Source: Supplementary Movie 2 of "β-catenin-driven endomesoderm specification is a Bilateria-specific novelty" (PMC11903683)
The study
The authors used CRISPR/Cas9 to put superfolder GFP (sfGFP) onto the endogenous β-catenin of the sea anemone Nematostella vectensis, to see where this protein is during germ layer specification and body axis patterning. β-catenin works both at cell-cell contacts and, when Wnt signalling is active, in nuclei.

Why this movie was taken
It shows the second of two example embryos left to develop without inhibitor, in 16‰ artificial seawater; other movies show embryos in a GSK3β inhibitor. Green is sfGFP-β-catenin, the only marker. One embryo is shown in a single panel, embedded in low-melting agarose. Spinning disk confocal, 20X objective; each frame is a maximum-intensity projection of 25 Z-sections covering 120 µm. The 91 frames were set to be taken every 5 min; the authors give a total of 28823 s (about 8 h), starting around the 32-cell stage. No clock or scale bar is printed, and the embryo's poles are not labelled.

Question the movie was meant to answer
When and where in the embryo is β-catenin seen in nuclei, and how does that relate to where the inner germ layer later forms?

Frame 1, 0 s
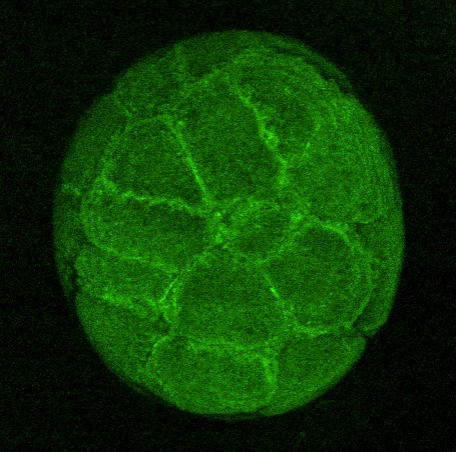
The embryo is a ball of large cleaving blastomeres, and its β-catenin sits mainly at cell contacts and diffusely in the cytoplasm. In animal cells generally, β-catenin links cadherins to the actin cytoskeleton at junctions. The free pool is normally phosphorylated by GSK3β in the APC/Axin destruction complex and degraded. When Wnt signalling or maternal factors block that complex, β-catenin builds up, enters nuclei and switches on target genes with TCF. Because sfGFP is fused to the endogenous protein, the signal reports both pools at native levels. No inhibitor is present, so the embryo's own regulation decides which nuclei accumulate it. In Nematostella, the animal pole becomes the gastrulation site and oral end, so the test is whether nuclear β-catenin marks the future inner germ layer there, or appears elsewhere.

At this stage, around 32 cells, sfGFP-β-catenin outlines the blastomere borders, most strongly along some shared contacts and where several cells meet. The cell interiors carry an even, weaker haze, and I see no convincing nuclear spots and no side of the embryo that stands out. Nuclear accumulation is therefore either absent or too weak to rise above the cytoplasm in this projection, and the axis cannot yet be read from β-catenin.

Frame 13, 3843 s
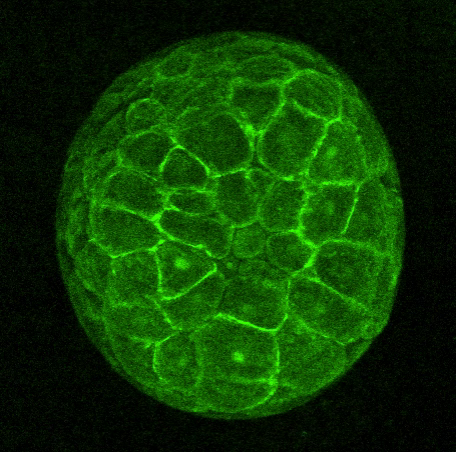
The embryo goes through two rounds of cleavage, and β-catenin now enters some nuclei, first weakly and then clearly. Its blastomeres flatten and sharpen their β-catenin-rich contacts between divisions, then round up with clefts between them, and the smaller daughters rebuild contacts that start out ragged. Mitotic rounding probably pulls neighbours apart, and cadherin–catenin complexes reassemble as they flatten again. The same side divides about five minutes ahead in both rounds, most obviously in the second, when it already has small daughters while large cells opposite are still rounded.

After the first division, around 2242 s, at least two cells on the later-dividing side briefly hold a faint central spot, which is gone about five minutes later as the next rounding begins. After the second division, compact spots stand out in several cells, strongest in two and faint in others. Their size and position fit nuclei, although centrosomal β-catenin is possible for the smallest. They lie mostly on the same later-dividing side, and the small cells in the middle of the view lack clear spots. This could be an early regional difference in β-catenin stability, or simply cell-cycle timing, since nuclei exist only between mitoses. With the poles unlabelled, it cannot yet be tied to germ-layer fate.

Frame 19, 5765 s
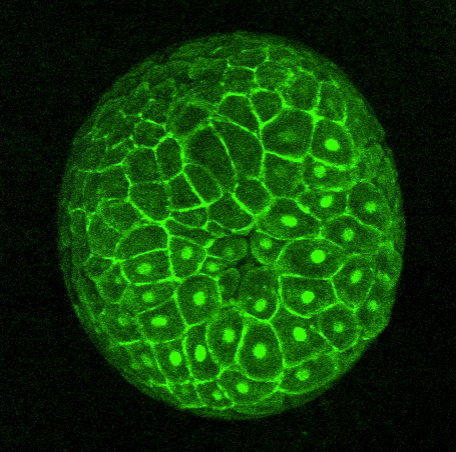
The embryo now divides into two territories: nearly every cell on the later-dividing side has strongly nuclear β-catenin, while the opposite side has almost none. Before the next cleavage more nuclei fill on that side. Those spots vanish as the blastomeres round up, probably because nuclear envelope breakdown releases the protein into the cytoplasm. After division the daughters flatten, and the spots return within roughly ten minutes, brightening further than in the previous cycle.

The negative cells have also divided and rebuilt sharp contacts, so cell-cycle phase alone no longer explains the difference. A regional block to β-catenin degradation, probably maternal, is more likely, with reimport after each mitosis. Only a few border cells look faint, so the boundary is fairly abrupt. Several small cells around the central gap are now positive, unlike my earlier description. Whether the inner germ layer arises from the positive or negative territory is still undecided; gastrulation must show which.

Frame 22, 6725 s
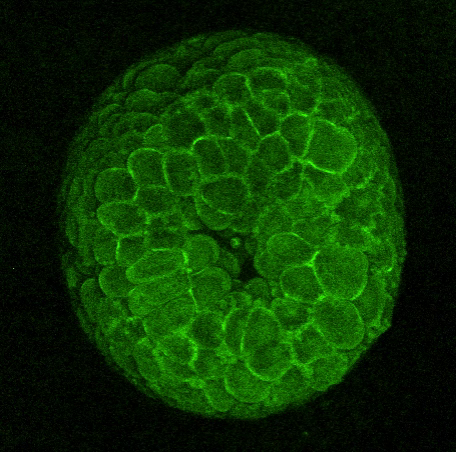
The embryo enters another round of mitosis, and the positive territory empties its nuclei of β-catenin without becoming visibly less distinct in its cytoplasm. The spots fade unevenly: within about five minutes many cells further from the central gap have dimmed or lost theirs while several beside the gap keep theirs, and five minutes later all are gone. By then cells in both territories have rounded up. Nuclear envelope breakdown probably releases the protein; the slightly stronger haze now in formerly positive cells fits dilution into the cytoplasm better than wholesale degradation.

Many cells have since cleaved into small daughters with ragged, dimmer contacts, while a few large ones remain rounded. The gap widens as its neighbours round up. Other Nematostella work shows that apical polarity and contacts loosen in mitosis and recover in interphase, which would explain this reversible loosening. The blank nuclei therefore do not show that Wnt-type signalling has stopped; the test is whether the same territory refills.

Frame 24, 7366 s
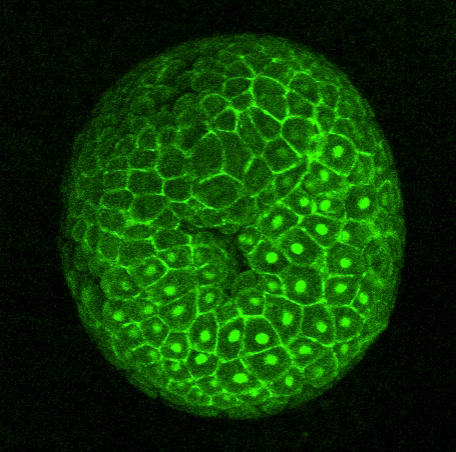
The same territory refills its nuclei with β-catenin after division, so the mitotic blank was an interruption and the embryo keeps its regional pattern across cell generations. Small spots reappear within about five minutes, while many contacts are still patchy, and five minutes later they are larger and much brighter. The surrounding cytoplasm darkens as they fill, which supports reimport of released protein, though new synthesis could add to it. In one daughter pair, both nuclei refill before a β-catenin-lined contact becomes clear between them, so nuclear entry does not wait for junction repair.

The opposite cells also flatten and sharpen their contacts, yet their nuclei stay essentially empty. Both territories can therefore build junctions, and the difference probably lies in how much free β-catenin escapes degradation. Strongly positive cells touch negative ones, with only a few faint nuclei near the border. The gap narrows as its neighbours spread, consistent with reversible mitotic loosening; nothing yet shows gastrulation or which territory becomes the inner layer.

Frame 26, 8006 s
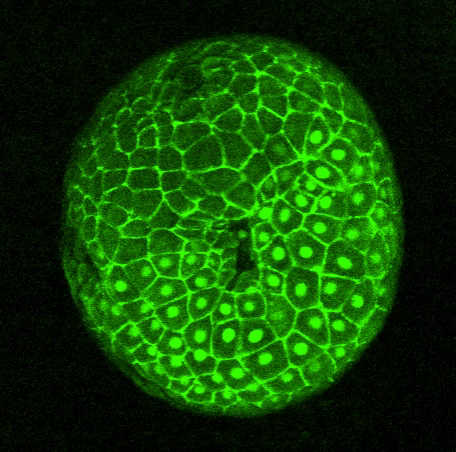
The embryo has reached interphase and uses it to load β-catenin into nuclei and seal its epithelium. In the positive territory nuclei become larger and brighter, as expected if nuclei swell while import continues. Cells near the border that lagged before, including a few beside strongly negative neighbours, now also show bright nuclei, so their earlier weakness was probably partly a timing effect. A few neighbours remain only faint, suggesting intermediate levels of stabilised β-catenin at the edge.

Contacts become continuous and straighter in both territories, and the cells around the gap flatten against each other until it is a narrow slit. The negative nuclei stay empty even as their junctions strengthen, so the difference outlasts the refilling phase.

One positive cell below the gap has lost its compact spot within about five minutes and now shows diffuse signal, while its neighbours stay bright. It is probably entering mitosis first, consistent with nuclear release rather than a regional loss of signalling.

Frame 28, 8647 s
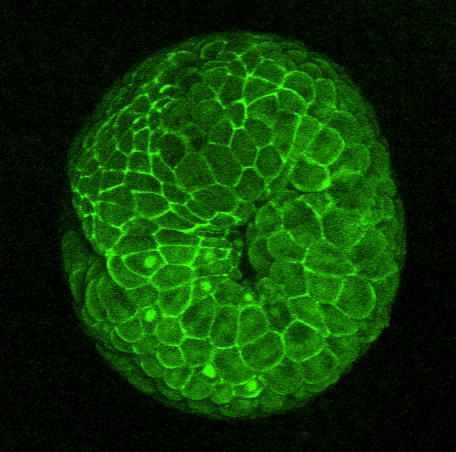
The positive territory enters mitosis ahead of most of the negative one, and its nuclear β-catenin disperses in a rolling sequence. The cell that emptied early has now been followed by its neighbours, supporting my reading that it was simply first into mitosis. Within about five minutes many nuclei on the far side of the gap and in the outer cells blank, while those on the opposite flank stay filled; five minutes later only a few scattered cells keep a spot.

The emptied cells round up with clefts between them and keep a diffuse cytoplasmic signal, as expected after nuclear envelope breakdown. Many negative cells stay flat with sharp contacts, though some near the border are rounding. This reverses the order of the first cleavages, when the now negative side divided first; the lead had shrunk to almost nothing by the previous round. Cell cycles have therefore probably lengthened more in the negative territory, so the two differ in cycle timing as well as in β-catenin, possibly because both follow the same maternal axis.

A deep cleft opens at one border, and the gap stays narrow this time, so rounding does not always widen it. In other Nematostella work, cleavage-stage embryos fold and relax with the cell cycle, so this need not be gastrulation.

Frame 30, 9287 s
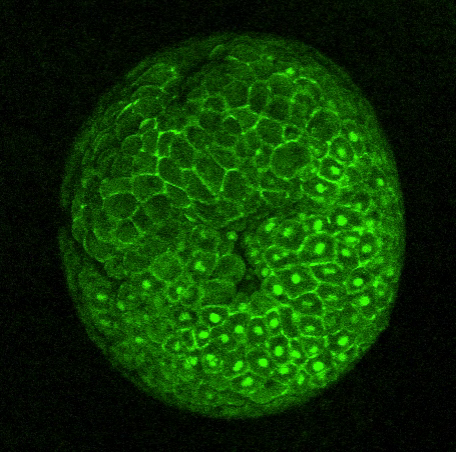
The positive territory completes division and refills its nuclei with β-catenin in roughly the order they emptied, so the rolling pattern runs through mitotic exit too. Small spots first return in outer cells and beyond the gap. About five minutes later most of this territory consists of smaller daughters with bright nuclei, clearer cytoplasm and contacts that are still patchy. The flank that kept its spots longest lags: its cells blanked after the others, and several beside the gap are still rounded and diffuse, while neighbours are just refilling. Their blankness is therefore probably timing, not loss of signalling.

The negative territory now follows into mitosis, as its cells round and their contacts dim, and some smaller daughters appear. Their nuclei stay empty, but those still in mitosis cannot be judged until interphase. At the far border, bright nuclei sit beside a large rounded negative cell, so the boundary persists through another generation. The gap stays open amid this loosening, with no clear inward movement of a cell sheet.

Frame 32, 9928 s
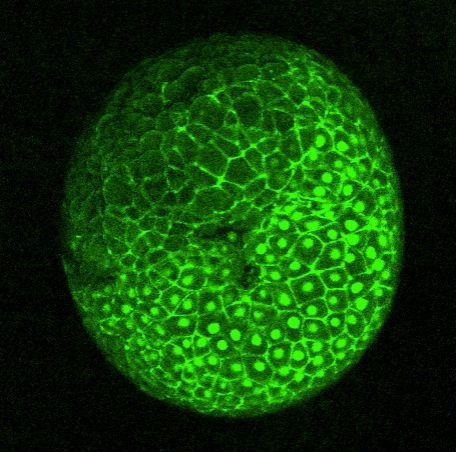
The positive territory completes another interphase reload, and its late flank catches up. Most of its nuclei grow larger and brighter while contacts become continuous, with the largest gain in about the first five minutes. The rounded, diffuse cells beside the gap give way to smaller cells with small or faint spots; the last to do so, below the gap, was still round and blank halfway through. This supports my reading that their blankness was mitotic timing.

The negative territory also finishes much of its division. Many smaller cells with sharpening contacts now lie among larger ones, and their nuclei remain empty even in flattened cells. One cell at the border holds a faint nuclear signal, probably from partly stabilised β-catenin.

A furrow deepens along the border by the gap, then partly closes as cells spread. Further along it, positive cells become narrow and crowded, probably squeezed as neighbours re-expand. This reversal fits cell-cycle folding better than gastrulation, so the fate of each territory remains open.

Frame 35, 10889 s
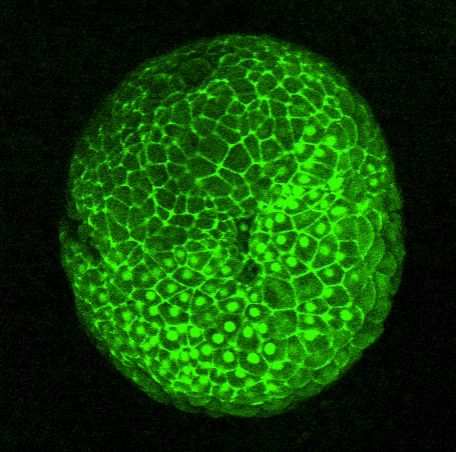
The positive territory begins another mitosis while the negative one is settling into interphase, so the two remain out of phase. For the first five minutes most positive nuclei stay full, though a cell just below the gap already turns diffuse. Dispersal then spreads to some outer cells, and within five more minutes many along that flank are rounded and hazy. Cells beside the gap and on the opposite flank mostly keep bright nuclei, so the wave again starts peripherally and the late flank still lags.

Some newly blank cells below the gap keep continuous contacts, whereas rounded outer cells have dimmer ones. Nuclear release therefore probably precedes junction loosening.

The negative cells, now smaller, rebuild a sharp β-catenin network yet keep empty nuclei, making mitotic timing an unlikely explanation. A few faint nuclei persist at the border, where positive cells near the gap are crowded and a cleft deepens farther along. Opposing mitotic rounding and spreading could cause both; sustained inward movement is not yet visible.

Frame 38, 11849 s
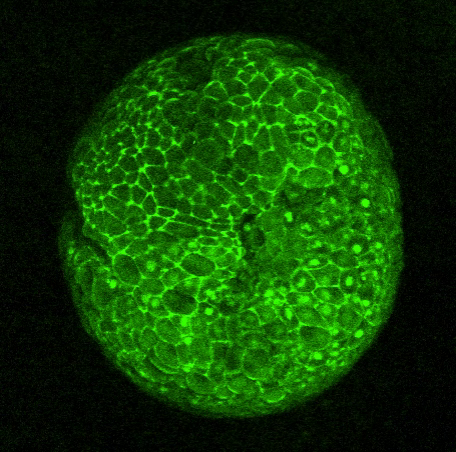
The positive territory is now spread across the whole division cycle: outer cells are already refilling their nuclei while cells beside the gap and on the late flank are still emptying. The outer cells that were hazy before show bright nuclei in smaller daughters within about ten minutes, so their β-catenin survives mitosis. Over the same ten minutes the late flank goes from mostly filled nuclei to rounded, diffuse cells. This supports a travelling mitotic wave, which probably reflects slightly offset cell-cycle clocks, rather than fading Wnt-type signalling.

Beside the gap, blank cells lose nearly all visible contacts by the end, after the nuclear spots disperse. This again fits nuclear release preceding junction loosening.

Negative cells still hold empty nuclei, but some now round up with dimmer contacts, probably starting their next division. Those bordering the gap are drawn into narrow rows pointing toward it, perhaps strained by rounding neighbours. Two large, dark oval cells on the positive side of this border are probably mitotic cells with less β-catenin. Nothing yet shows a sheet moving inward.

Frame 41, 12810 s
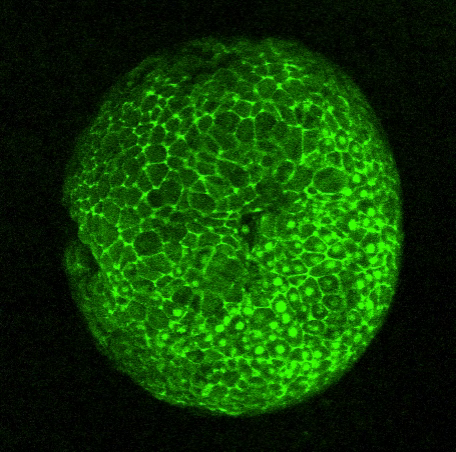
The positive territory comes out of this mitosis with more, smaller cells and reloads nearly all of their nuclei with β-catenin. Refilling spreads from the outer cells toward the gap. Large dark cells scattered among filled neighbours halfway through are replaced within about five minutes by smaller cells with faint central spots, so they were late dividers rather than cells that had lost stabilised β-catenin. Beside the gap, cells that had lost nearly all contacts first regain nuclear spots and then outlines, repeating the order of import before junction repair.

One dark oval cell near the border gives way to smaller cells, one with a faint nucleus, which supports mitosis. Other border cells beside the gap then round into a hazy patch, so they divide later, closer to the negative schedule.

Negative cells round and their contacts dim, still without nuclear signal. The narrow rows partly relax, probably as mitotic strain eases. The outer cleft persists, but no sheet moves inward.

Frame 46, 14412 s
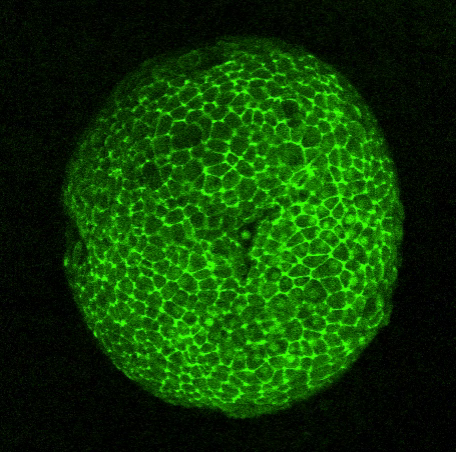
The positive territory now loses most of its nuclear β-catenin without an obvious mitosis, which breaks the earlier pattern. For about five minutes its nuclei stay bright; over the next twenty or so, compact spots become broader, dimmer discs, while many of the same cells remain polygonal with continuous, strong contacts. Fading starts beside the gap and reaches outer cells later, opposite to the recent mitotic wave. Because contacts stay bright, bleaching alone is unlikely. Stabilised β-catenin is probably being degraded, exported or diluted in swelling nuclei during a longer interphase; slow preparation for mitosis remains possible. The brightest nucleus instead vanishes within about five minutes, so some cells may be dividing.

The negative cells complete division into a fine, sharply outlined epithelium with empty nuclei. Both territories are now synchronised enough to look alike, and only faint nuclei mark the positive one. Refilling after its next division would show whether regional signalling persists. The gap remains, without sustained inward movement.

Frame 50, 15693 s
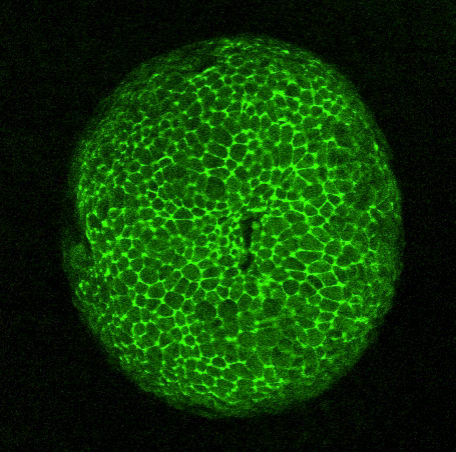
The embryo appears to move from wave-like cleavage to scattered divisions, while the positive territory's nuclear β-catenin keeps fading. The last faint nuclear discs become almost indistinguishable from the cytoplasm over about twenty minutes, yet most cells stay polygonal with strong contacts. Individual cells swell into dark, round profiles among flat neighbours. One on the positive flank is largest after about fifteen minutes and gives way to small cells by the next frame, so it probably divided.

The small cells now in its place show no clear nuclear spots, and neither do their neighbours. Rapid refilling after mitosis has therefore not returned, which favours a real drop in nuclear β-catenin over mitotic emptying. Lower stability, less import or dilution remain possible; late reloading cannot be excluded.

The gap narrows, and cells along one side form a patch of tiny, sharply outlined surfaces. Recent division or local crowding could explain this, as could apical constriction, but no sheet moves inward. A small bright body stays at the gap's edge. It has kept its signal through earlier mitoses that emptied the neighbouring nuclei, so it is not an ordinary cycling nucleus and may be a polar body or an extruded cell.

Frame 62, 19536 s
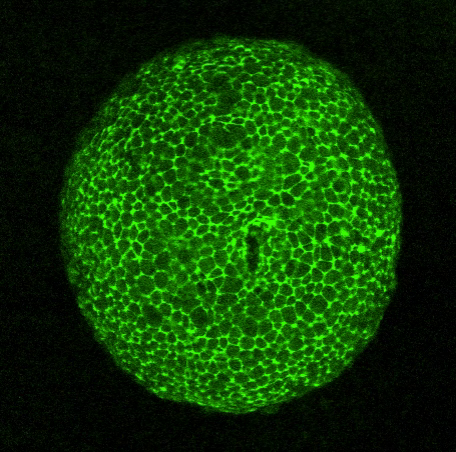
The embryo builds a finer blastula epithelium while β-catenin stays junctional, with no nuclear territory returning over about an hour. Small clusters of cells round up and dim their contacts. Within the first ten minutes or so, cells beside the gap and a patch farther below it loosen at nearly the same time; both sharpen again over the next twenty minutes or so and then hold smaller, clearly outlined cells. An area above the gap loosens only as these recover. Division is therefore local and staggered.

None of these new cells shows a clear nuclear spot, although earlier cycles refilled within about ten minutes. This strengthens the case that the formerly positive territory has lost stabilised nuclear β-catenin, probably as early maternal regulation ends or degradation increases. Low nuclear levels hidden by the dense contacts remain possible.

The outer cleft closes within about twenty minutes and the outline smooths, so it was not lasting invagination. The gap shortens but remains, with strong β-catenin at tightly packed contacts at one end, perhaps reflecting crowding or tension. The small body at its edge disappears. No sheet moves inward, so the inner layer's origin is still unknown.

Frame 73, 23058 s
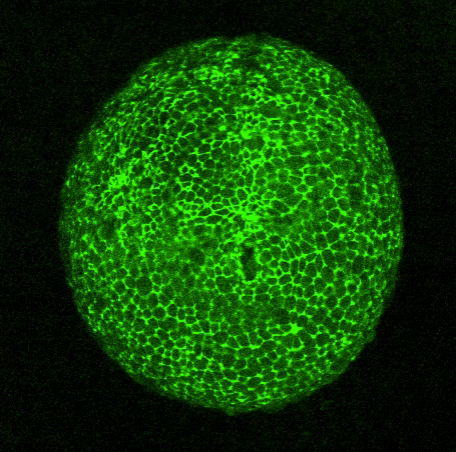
The embryo keeps dividing locally, and it now develops a regional difference in its epithelium rather than in its nuclei. Above the gap, cells pass through a hazy stage with weak contacts for about half an hour, probably a staggered round of mitosis. Many smaller cells with sharp contacts then occupy the area.

Over the last twenty minutes or so, β-catenin becomes concentrated at contacts in a band running up from the gap and in a crowded cluster toward the flank. Cells beside the gap narrow into rows converging on its end. Because this lasts while neighbouring patches change, it may reflect apical constriction or tension reinforcing junctions, although crowding after division or overlap in the projection could brighten it too.

This region lies opposite the formerly positive cells I followed below the gap, so it probably derives largely from the negative territory. If it becomes the pre-endodermal plate, the inner layer would come from cells that lacked nuclear β-catenin. The gap persists and no sheet clearly moves inward, so this remains a prediction. No nuclear territory returns.

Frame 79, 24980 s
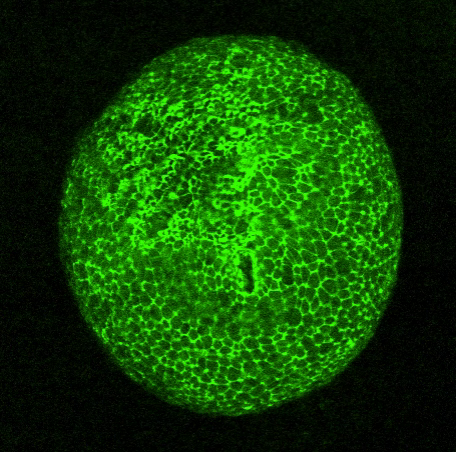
The embryo now probably begins shaping its pre-endodermal plate, as a broad patch above the gap reorganises into a distinct domain. For about fifteen minutes its cells mostly keep readable outlines. Over the next fifteen, the patch becomes crowded with small profiles and thick, broken β-catenin-rich contacts around a darker centre, while the band on one flank condenses into a sharp, curved edge. Neighbours outside that edge elongate toward it, as if pulled, and the embryo's outline flattens on this side. In Nematostella generally, cells at the animal pole constrict apically and buckle inward as bottle cells [PMC3035026]; this plate, called pre-endodermal in older work, is now assigned to mesoderm [PMC12381260]. Here the dark centre could be a shallow depression. Overlapping cell layers in the projection, or another transient blastula fold, remain alternatives.

The activity is centred away from the gap, which stays open, so the gap is unlikely to be the blastopore, and the earlier rows pointing to it were probably not its rim. The patch lies on the formerly negative side, and no clear nuclear β-catenin returns. This strengthens the prediction that the inner layer comes from cells lacking early nuclear β-catenin.

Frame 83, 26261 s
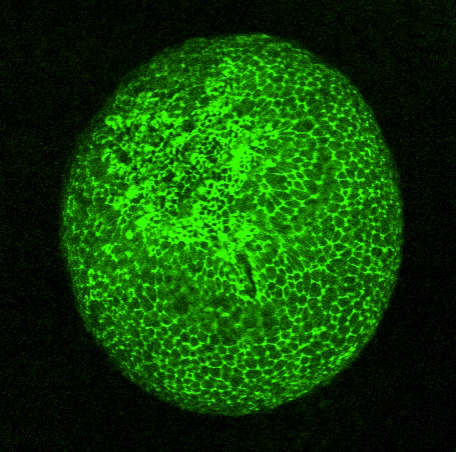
The embryo is probably consolidating its pre-endodermal plate, as the patch above the gap becomes a mosaic of very small cells joined by dense, β-catenin-rich contacts. Hazy areas inside it resolve into tiny outlined cells over about fifteen minutes, starting near the flank edge and the side facing the gap. My "shallow depression" was therefore probably, at least in part, cells with contacts loosened by division. The sharp curved edge also breaks into a broader bright cluster, so it was not a stable fold.

Neighbours outside that flank stay stretched toward the patch throughout, while cells farther away remain more evenly polygonal. Sustained pulling by apical constriction would explain this and the small profiles; division alone would explain small cells but less readily the lasting stretch. The gap also narrows and its upper end tilts toward the patch, perhaps under the same strain.

Hazy contacts below the gap suggest local mitosis outside the patch. No clear nuclear β-catenin returns, and inward bending is still not resolved in this projection.

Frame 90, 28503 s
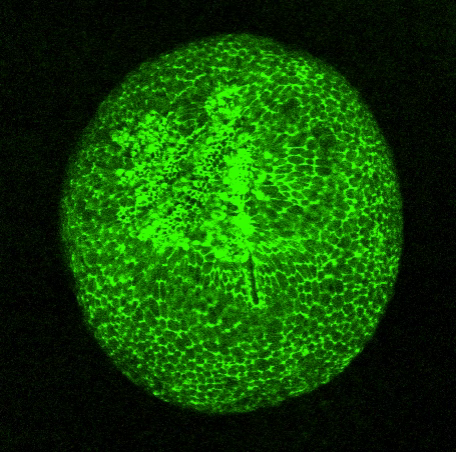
The embryo probably tightens its pre-endodermal plate, as the patch's cells expose still smaller surfaces joined by dense, β-catenin-rich contacts. Over about forty minutes its scattered bright contacts consolidate into clusters along the margin, strongest in the flank band nearest the gap, while a finer mesh remains inside. Cells outside that flank stay stretched toward the patch, and cells below it now fan toward its lower edge. Such lasting, multi-sided stretch favours sustained apical constriction over division, although crowding and overlapping layers could add to the brightness.

The gap thins to a straight slit running into the bright flank, and cells beside it elongate across it. Strain or active closure may draw its sides together, so it is probably mechanically coupled to the plate without being the blastopore.

No clear nuclear β-catenin returns. The candidate inner layer lies on the formerly negative side, so early nuclear β-catenin probably marked future outer-layer cells instead. Without continuous lineage tracing or visible inward bending, this remains an inference.

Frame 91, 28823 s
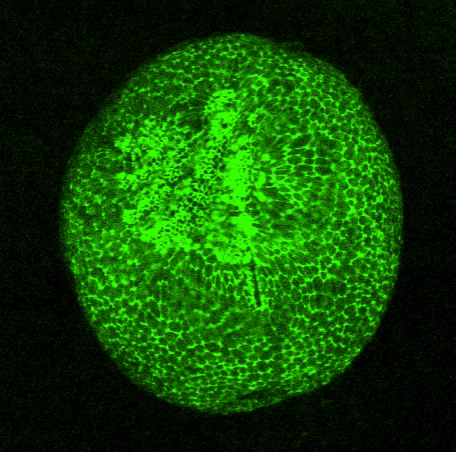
The embryo keeps the probable pre-endodermal plate under tension to the end of the movie, with only modest change in these last five minutes. Cells in the upper part of its flank band draw together, so their scattered β-catenin-rich contacts become a more continuous, compact cluster, while the tiny-celled mesh inside the plate persists. Neighbours remain stretched toward the band and the gap thins slightly, as expected if apical constriction continues; crowding or overlapping layers could still contribute to the brightness. Contacts remain weak below the gap, probably from local division.

No clear nuclear β-catenin reappears, although low levels could be hidden among the dense contacts. Over the whole movie, early nuclear β-catenin cycled with mitosis on one side, then faded before the plate formed on the other. Tissue motion followed from 8006 s carries negative-side positions into the plate or to its edge, and most positive-side positions outside it. The inner layer therefore probably comes from the negative territory, so early nuclear β-catenin does not appear to mark its precursors. The movie ends before visible invagination, positions at the border end at the plate's flank, and single cells were not traced, so this remains an inference.

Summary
The embryo keeps β-catenin at cell contacts throughout, but lets it into nuclei in only one territory and only for a time. At 0 s it lined blastomere borders without clear nuclear signal. Faint nuclear spots flickered on in a few cells around 2242 s, were clear in several by 3843 s, and by 5765 s one side was strongly positive and the other almost empty. Through about 12810 s the positive nuclei emptied as cells rounded for mitosis and refilled within roughly ten minutes afterwards. Release at nuclear envelope breakdown and reimport probably explain this, while regional stabilisation, perhaps maternal, probably maintained the pattern. Around 13100–15700 s nuclear signal faded in cells that mostly stayed flat, and I saw no territory refill later. The embryo then divided in scattered patches, forming a fine epithelium by 19536 s. From about 24980 s, cells on the formerly negative side formed a dense patch with small surfaces and β-catenin-rich contacts, probably the pre-endodermal plate, which recent work assigns to mesoderm [PMC12381260], and neighbours stretched toward it.

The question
The movie answers this largely. It clearly answers when and where: nuclear β-catenin was visible faintly from about 2242 s, clearly from 3843 s, and until about 15000–15700 s, between mitoses, in one broad territory, best seen at 8006 s. The relation to the inner layer is inferred. Following tissue motion between 8006 s and 28823 s carries negative-side positions into the probable plate or to its edge, and most positive-side ones outside it; positions at the border end at the plate's flank and cannot be assigned. Its precursors therefore probably lacked early nuclear β-catenin, and positive cells probably became mostly outer layer. Visible invagination, single-cell lineages and labelled poles are missing, weak nuclear signal could be hidden, and this is one embryo.

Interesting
First, positive cells emptied their nuclei before contacts dimmed, and sometimes refilled before contacts returned (about 10889–12810 s). Nuclear and junctional pools may follow separate mitotic controls. I am moderately sure of the order. Faster imaging with nuclear envelope and cadherin markers, plus photoconvertible β-catenin, would test it.

Second, the territories changed order in the cell cycle. The future negative side divided about five minutes ahead in the first rounds, the two nearly matched at 6725 s, and from 8647 s the positive side led, by about ten and then twenty minutes, with travelling waves inside it. Cycles therefore probably lengthened sooner in the negative territory. One maternal axis might set both cycle timing and β-catenin stability, or one might influence the other. The reversal is clear; the link is a guess. A histone marker with GSK3β inhibition or β-catenin knockdown would test whether timing changes.

Third, nuclear signal faded without obvious mitosis, starting beside the gap (about 13100–15700 s). This could mark a handover from maternal to zygotic control. I am fairly sure of the fading, unsure of the cause. Blocking transcription or the proteasome, with a nuclear marker, would separate explanations.

